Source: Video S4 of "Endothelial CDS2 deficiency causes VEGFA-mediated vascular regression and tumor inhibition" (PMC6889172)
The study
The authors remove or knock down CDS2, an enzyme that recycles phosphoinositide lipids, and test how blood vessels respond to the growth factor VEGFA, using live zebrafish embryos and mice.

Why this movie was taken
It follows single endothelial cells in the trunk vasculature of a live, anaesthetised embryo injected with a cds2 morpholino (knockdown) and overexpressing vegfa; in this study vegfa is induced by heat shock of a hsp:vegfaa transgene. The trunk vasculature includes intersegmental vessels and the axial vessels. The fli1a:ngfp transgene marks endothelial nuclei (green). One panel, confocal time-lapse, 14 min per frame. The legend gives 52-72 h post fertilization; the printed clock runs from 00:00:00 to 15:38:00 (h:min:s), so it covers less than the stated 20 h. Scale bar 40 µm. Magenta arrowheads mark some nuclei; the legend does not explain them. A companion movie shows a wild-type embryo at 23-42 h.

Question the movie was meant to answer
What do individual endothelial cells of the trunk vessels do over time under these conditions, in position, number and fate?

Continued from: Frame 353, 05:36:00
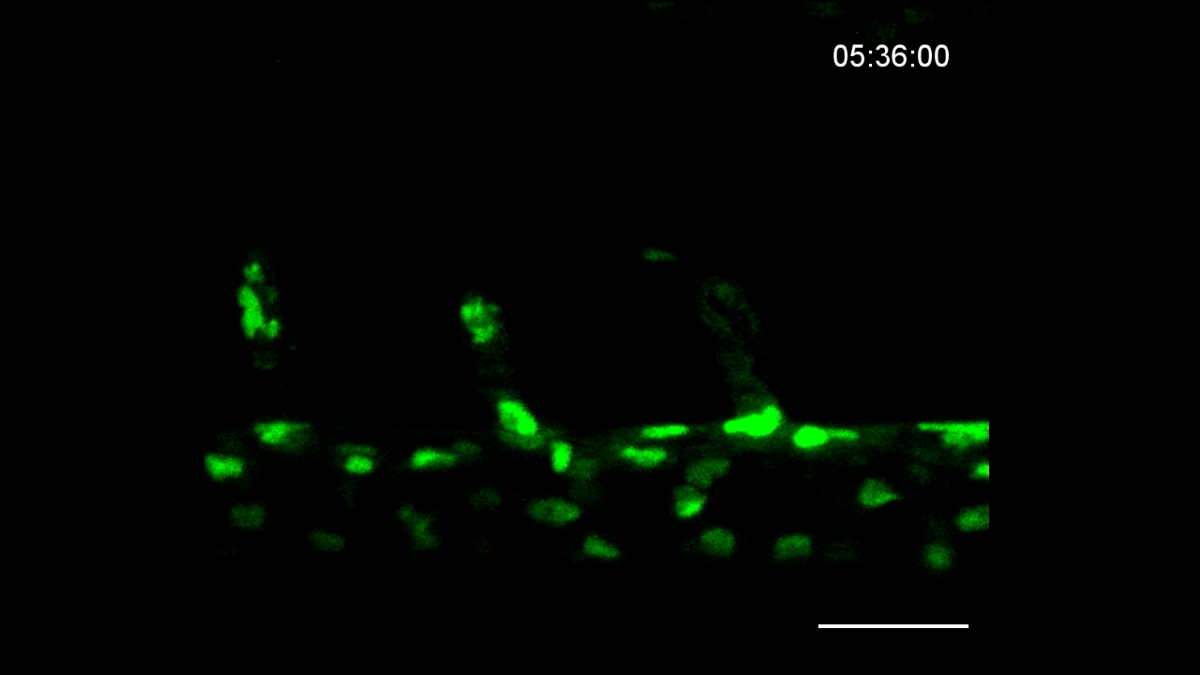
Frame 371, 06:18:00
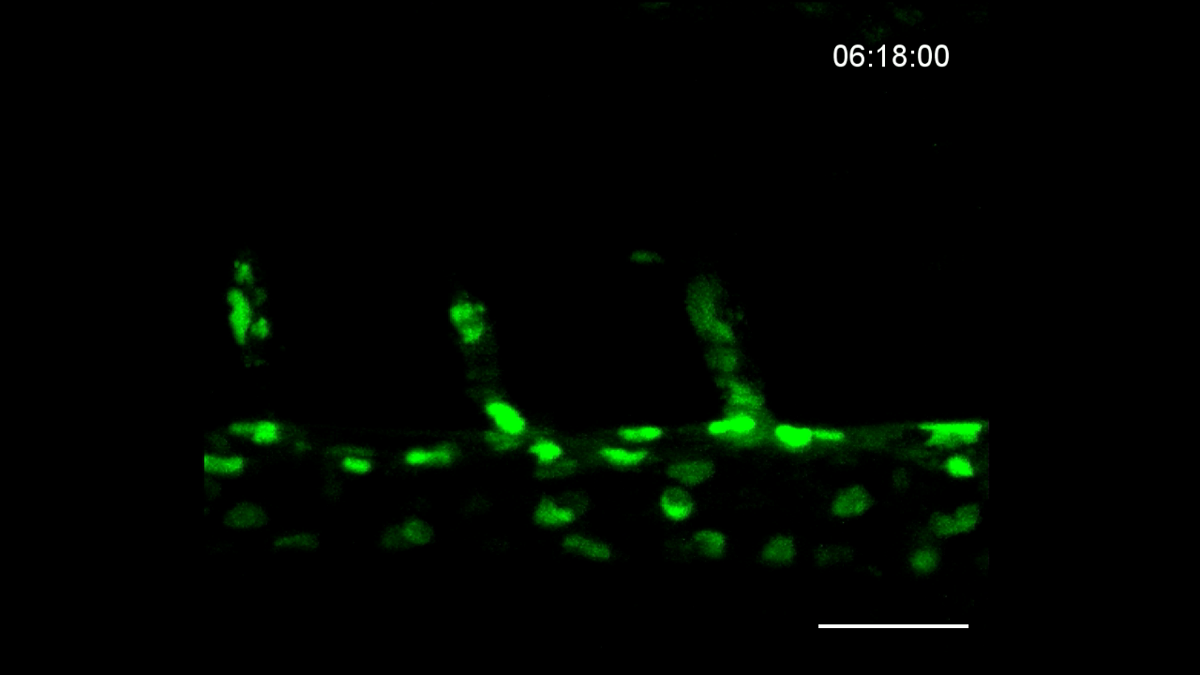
An endothelial cell at the root of the right ISV is probably dividing. At 05:36 a compact knob sits at the mouth above a flat nucleus. By 05:50 the knob is gone, and smooth GFP fills the sprout, strongest at its base and reaching the tip along one wall. Nuclear envelope breakdown at mitosis would release nuclear GFP like this, and dividing cells in wild-type ISVs of the companion movie flood their cell bodies in the same way. By 06:18 the basal haze thins and a compact body appears beside the flat nucleus, perhaps a daughter re-importing GFP. A second daughter is not yet clear, so a ruptured nucleus or early death remains possible, though no granules form.

If the signal marks that cell's cytoplasm, its body still spans the sprout: the nucleus had retreated, but the cell had not. The flat nucleus stays intact throughout, so it belongs to a separate cell.

The nucleus ahead on the roof moves about 3 µm beyond shared drift without the flat one following, which weakens collective migration. The middle and left ISV nuclei hold.

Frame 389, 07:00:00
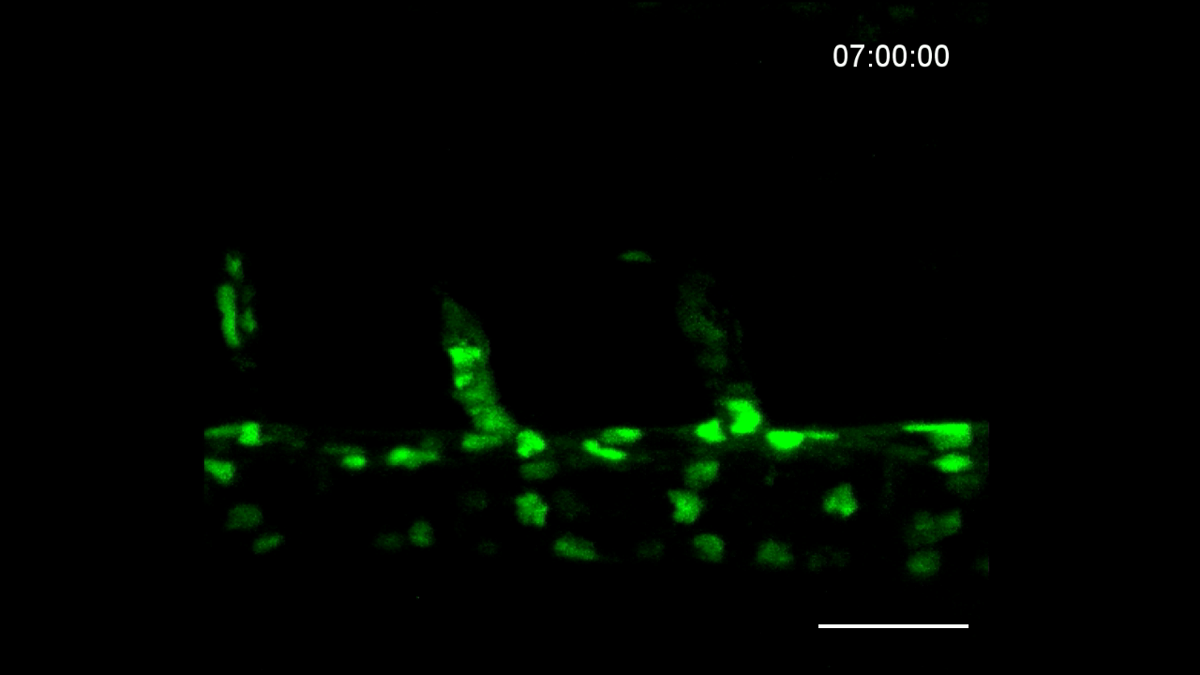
A second retreated endothelial cell, at the root of the middle ISV, now appears to enter mitosis. Its marked nucleus is still compact at 06:32. By 06:46 it is gone and GFP fills the ISV to a tapered tip beyond the upper nucleus, as expected if the nuclear envelope opened. This cell body, like the right one, therefore probably still spans its sprout although its nucleus had retreated. No clear daughters have formed by 07:00, so nuclear rupture or early death remains possible.

The upper nucleus drops about 7 µm during the same step, perhaps pulled as the neighbour rounds, then separates into a bar and a spot, which could be folding or fragmentation.

In the right ISV, the sprout haze fades while compact nuclei brighten and separate at the root, consistent with GFP re-import after division, though overlap leaves the daughters' identity uncertain. If so, vegfa still drives cycling, while low PIP2 probably limits dorsal migration. The left ISV holds.

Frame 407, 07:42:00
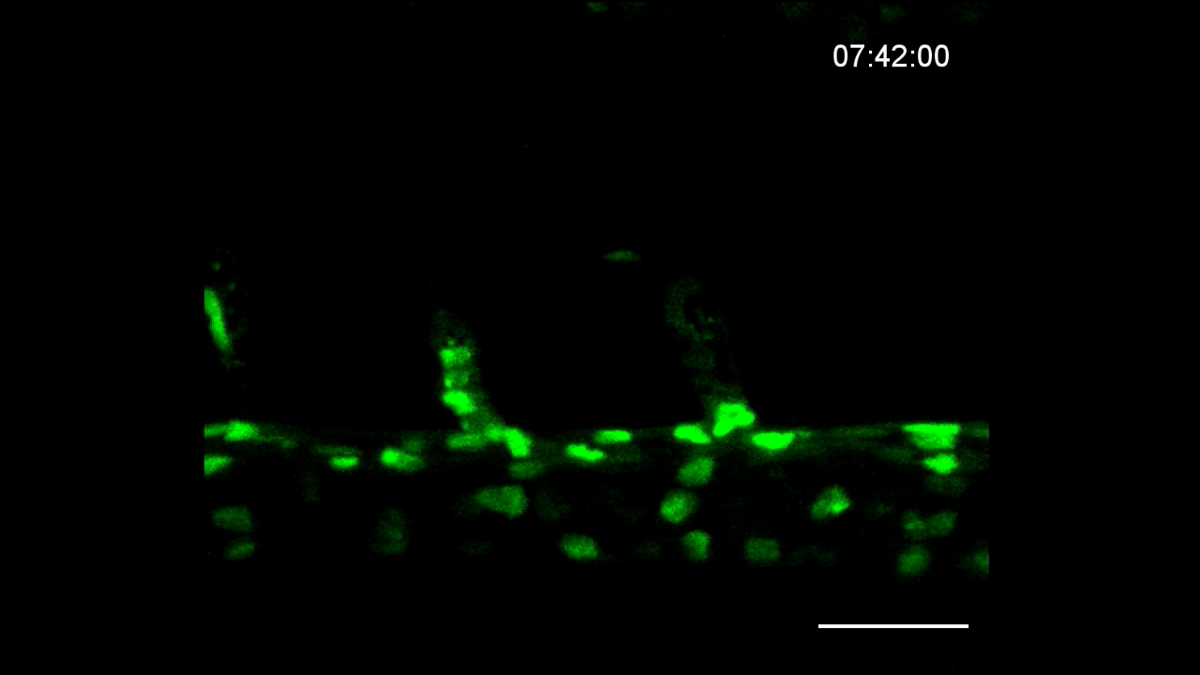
The retreated endothelial cell at the root of the middle ISV has most likely completed mitosis. Two compact nuclei appear within its GFP-filled body by 07:14, about 8-9 µm apart, and separate to roughly 12 µm by 07:42 as the surrounding haze fades. This is what re-formed daughter nuclei re-importing GFP should look like, and it weakens the rupture or death alternative. They lie along the ISV axis: the brighter one sits inside the ISV, the dimmer one at the axial junction. Division therefore puts a nucleus back in the ISV without the vessel visibly extending, so cycling under vegfa continues while dorsal advance does not.

The ISV's upper nucleus stays split into a bar and a spot, with tiny specks above, making fragmentation more plausible. In the left ISV, two smaller bodies shrink to specks by 07:14 beside an intact elongated nucleus, suggesting cell loss, though departure from the imaged depth is possible. The right sprout's fading reporter turns granular, consistent with GFP re-import or early remnant breakdown, and its root nuclei stay low.

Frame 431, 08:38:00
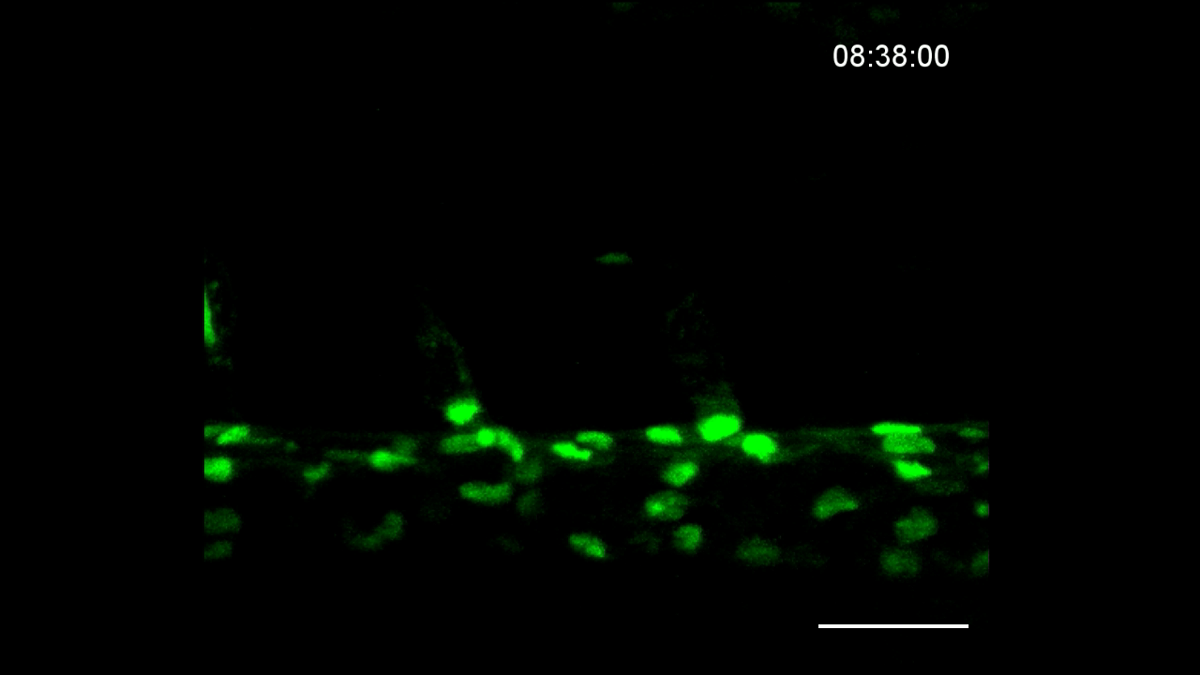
The middle ISV is now losing its nuclei, but not in the way the right one did. Its upper nucleus, still a lobed body with a spot at 07:56, dims and opens into a ring by 08:10 and a thin looped strand by 08:24. By 08:38 only faint reporter outlines the sprout. The nucleus's GFP drains away over about 40 minutes, and no extra nucleus or matching gain in signal appears at the root, so breakdown or death of that cell is more likely than retreat into the root; loss without discrete fragments leaves this uncertain. The upper daughter sinks about 3 µm and rounds at the root, while its sister stays in the junction, so the return of a nucleus to the ISV that I inferred from this division was brief. New cells evidently do not restore dorsal advance.

In the right ISV, the root nuclei compact and reporter fades above but persists as a cap around them, consistent with continued GFP re-import or with cytoplasm withdrawing to the base. The nucleus beside them rounds, possibly before mitosis.

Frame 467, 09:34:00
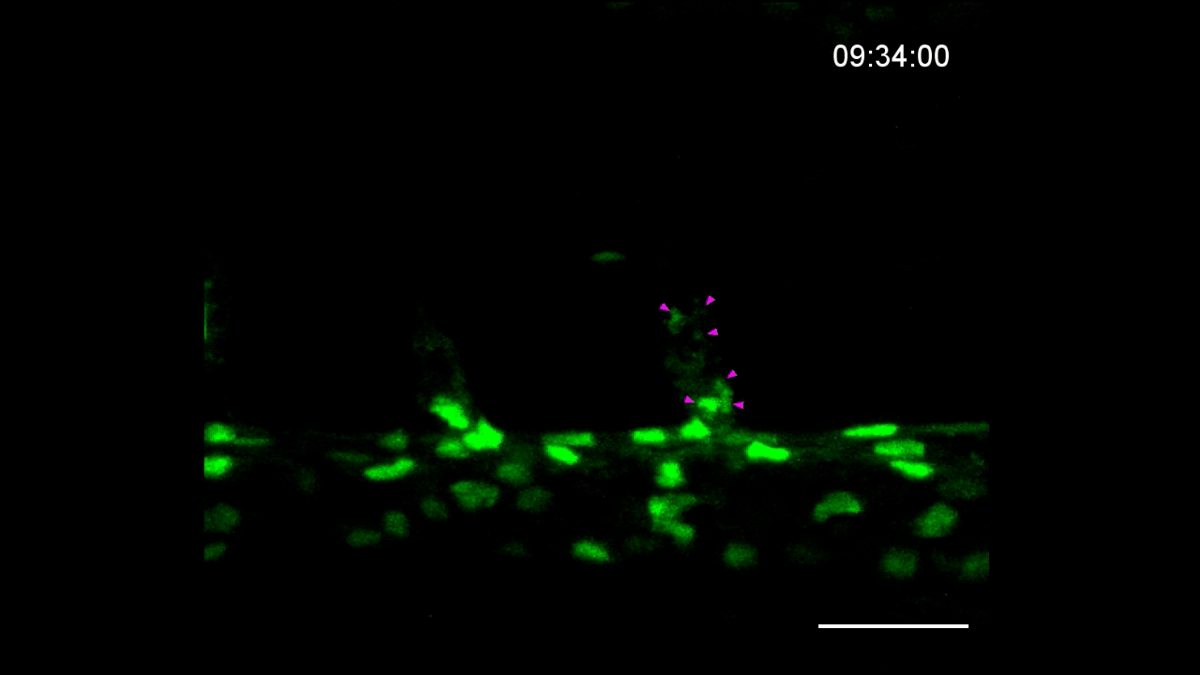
A retreated endothelial cell at the root of the right ISV now appears to be dying. At 08:52 its nucleus still lies within a compact mass; by 09:06 it stands out as a lobe above its neighbour, and by 09:20 that lobe has broken into irregular clumps. At the same moment smaller bodies appear along the sprout up to about 30 µm above the root, where there was only faint haze, so the whole cell body is fragmenting within 14 minutes. Mitosis gives smooth GFP followed by two compact daughters, so apoptosis fits better, though no death marker is present. The neighbouring nucleus stays intact: not every retreated cell is being absorbed into the axial roof. VEGFA normally supports endothelial survival through PI3-kinase and Akt. CDS2 loss weakens Akt activation by VEGFA in human endothelial cells, although there it did not by itself cause apoptosis (PMC7058007); lost flow could contribute.

The nucleus beside the junction elongates along the roof without dividing, against the mitosis I suggested. In the middle ISV, root nuclei reshape but remain intact, and faint reporter persists above. The left ISV's nucleus thins mainly as drift carries it out of view.

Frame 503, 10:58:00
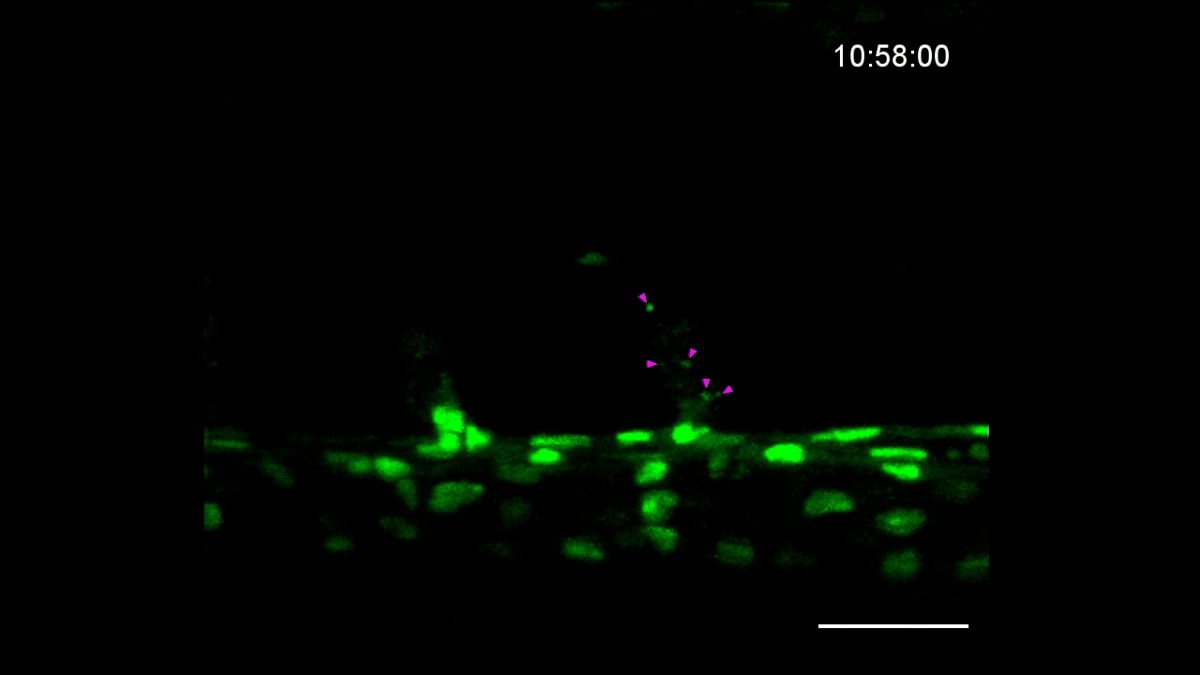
The endothelial cell at the root of the right ISV is completing its breakdown. The irregular clumps above the root split into small separate bodies, most numerous around 10:02-10:16, while similar bodies line the sprout. They then dim and drop out, until by 10:58 only a few remain, including a compact one about 2 µm across some 33 µm above the roof. No daughter nuclei form from this debris, so apoptosis is now well supported. Fading probably reflects degradation or engulfment by neighbours or macrophages, which are unlabelled here. This granular, unrecovered loss differs from the smooth haze at 05:50, after which compact nuclei returned at the root, so that event still reads best as mitosis, and the dying cell may be one of its daughters.

The adjoining nucleus is still intact at the roof, so only one root cell has broken up so far, perhaps the one still extended into the sprout. Farther along, the axial nucleus moves about 7 µm away from the junction beyond shared drift. In the middle ISV, root nuclei round and rearrange but stay intact beneath fading reporter.

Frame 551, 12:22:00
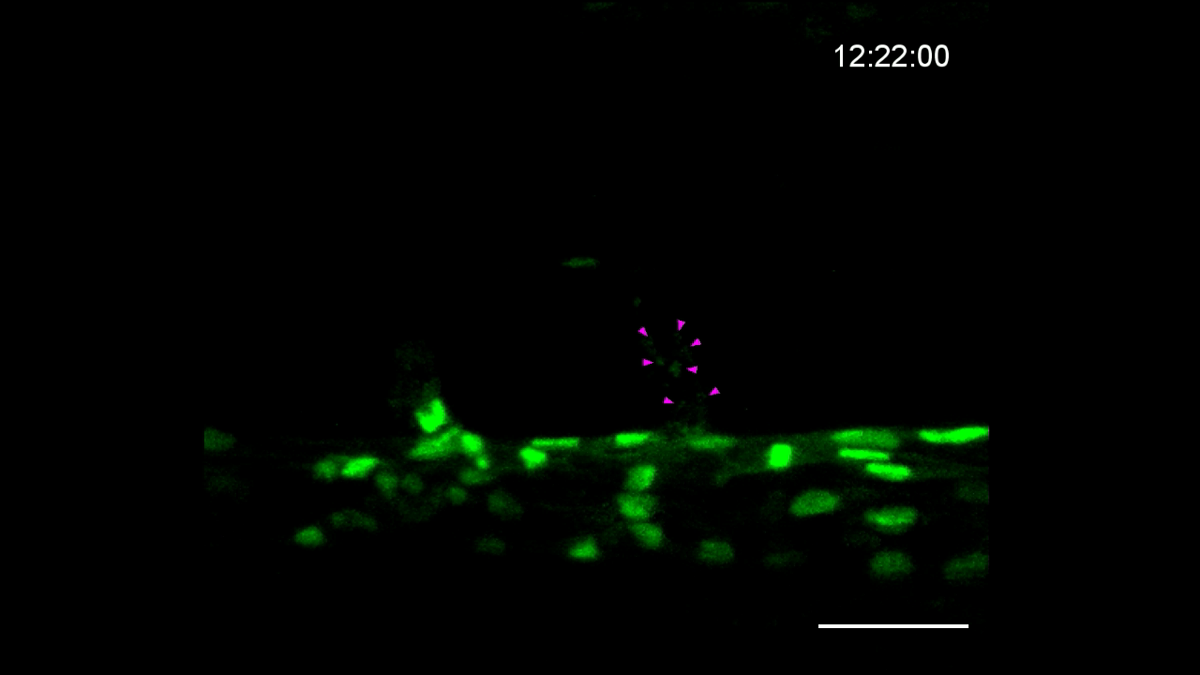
A second endothelial cell at the root of the right ISV has now died. Its nucleus stays compact on the roof until 11:12, then by 11:26 stands up into the sprout as a bar about 10 µm tall, as if the cell were re-entering the ISV or being extruded from the wall. By 11:40 the bar is gone and granular GFP fills the lower sprout to about 26 µm. Separate bodies are clear by 11:54 and mostly faded by 12:22. No compact daughters form, so apoptosis fits better than mitosis, although a failed division is possible. A dimmer flat nucleus stays intact in the roof below, so the axial wall persists.

A cell that is not at the right root breaks up too. Within the axial region beneath the middle ISV, a smooth nucleus about 10 µm across turns into a bright, lobed clump at 12:08 and into separate bodies about 5 µm across by 12:22, with its overall GFP reduced. This is probably apoptosis of an axial endothelial or other fli1a-expressing cell. Death in both places points to failing survival support, probably weak PI3-kinase–Akt output, though PIP2 is not measured here.

Above it, the uppermost root nucleus of the middle ISV becomes notched but does not fragment.

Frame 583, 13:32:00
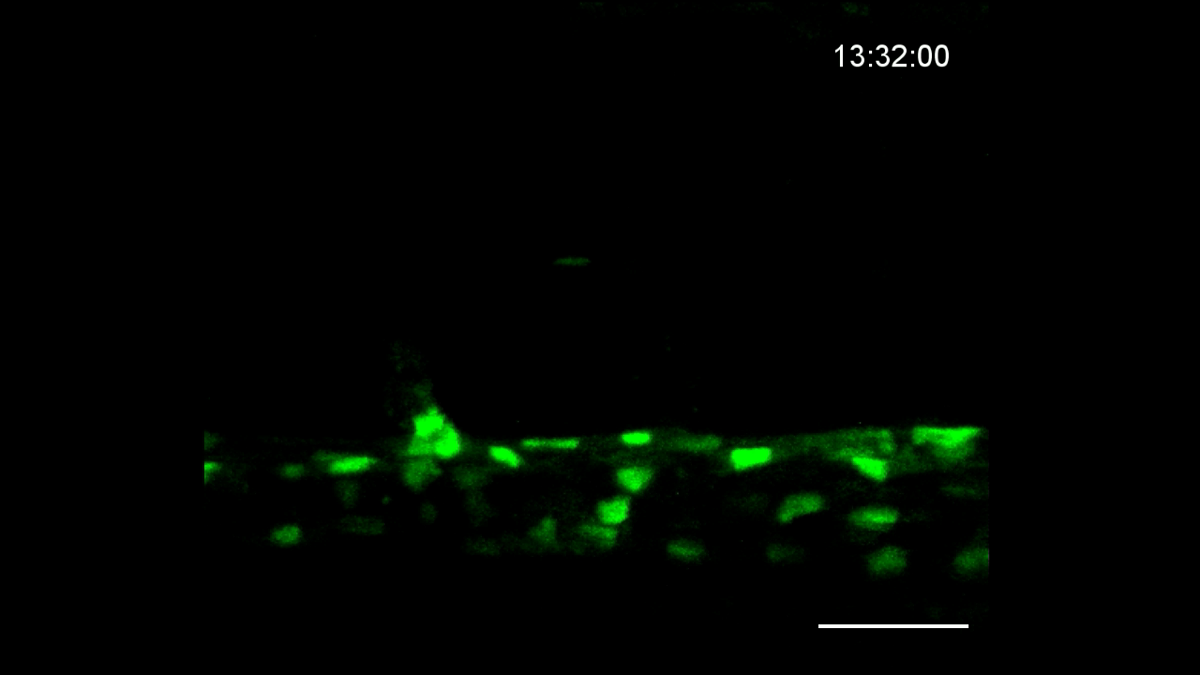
The right ISV's dead endothelial cells are now being cleared. Their GFP-bearing fragments, picked out by the arrowheads, are still numerous along the sprout at 12:36, few by 12:50, and almost all gone by 13:32. No nucleus replaces them and the sprout's outline disappears, so its retraction and cell loss probably end in regression of the ISV, although an unlabelled sheath could remain. Neighbours or macrophages may have engulfed the remnants, but quenching or washout would look similar.

The axial roof stays populated beneath. After allowing for shared drift, roof nuclei on either side approach the junction by roughly 3-5 µm, perhaps as neighbours spread to reseal the wall where cells were lost.

The middle ISV's upper root nucleus settles about 2 µm and stays intact under persistent faint reporter. Farther along the roof, beyond the right ISV, a broad nucleus swells and becomes mottled by 12:50. At 13:18 it disperses into granular GFP, and a thin flat nucleus beneath it loses its sharp outline in the same step. This could be mitosis or another death; no daughters are clear by 13:32.

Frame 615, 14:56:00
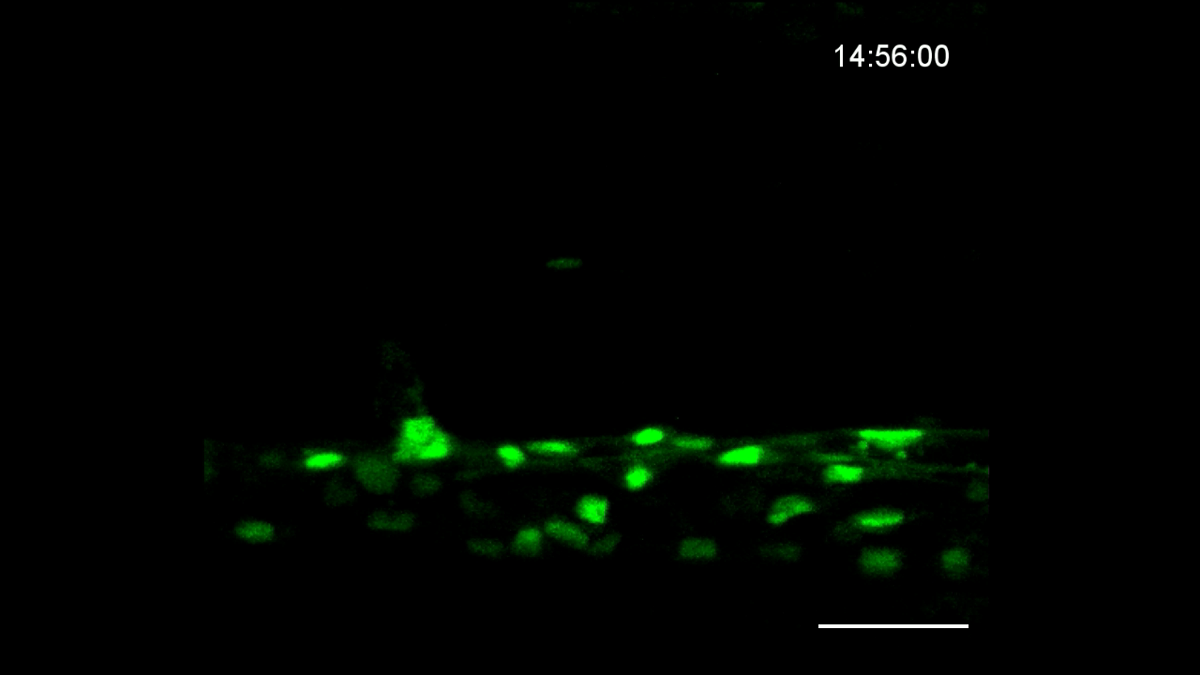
Another endothelial cell has most likely died, this time in the axial roof beyond the right ISV. The granular GFP I left open as mitosis or death breaks into small round bodies by 14:00, which are mostly gone by 14:28, with a few specks left at 14:56. No compact daughters form, so apoptosis fits best, though this was not a cell that had visibly retreated from one of the three ISVs. A thin nucleus beneath it returns only as a dim streak, so it may be damaged or partly out of the imaged depth. With the earlier loss beneath the middle ISV, this suggests that failing survival signalling reaches the axial vessels too, if low PIP2 is the cause.

A flat neighbouring roof nucleus advances steadily about 12 µm beyond shared drift until it overlies the debris, as if a surviving cell is covering the gap and perhaps engulfing the remnants. The roof stays continuous.

No nucleus re-enters the right ISV. One roof nucleus there moves about 5 µm toward its neighbours, consistent with continued resealing. In the middle ISV, the root nuclei pack lower and closer, intact, beneath persistent faint reporter. Below them, a compact round axial nucleus about 9 µm across dims and widens at 14:56, the first step of either mitosis or nuclear leakage.

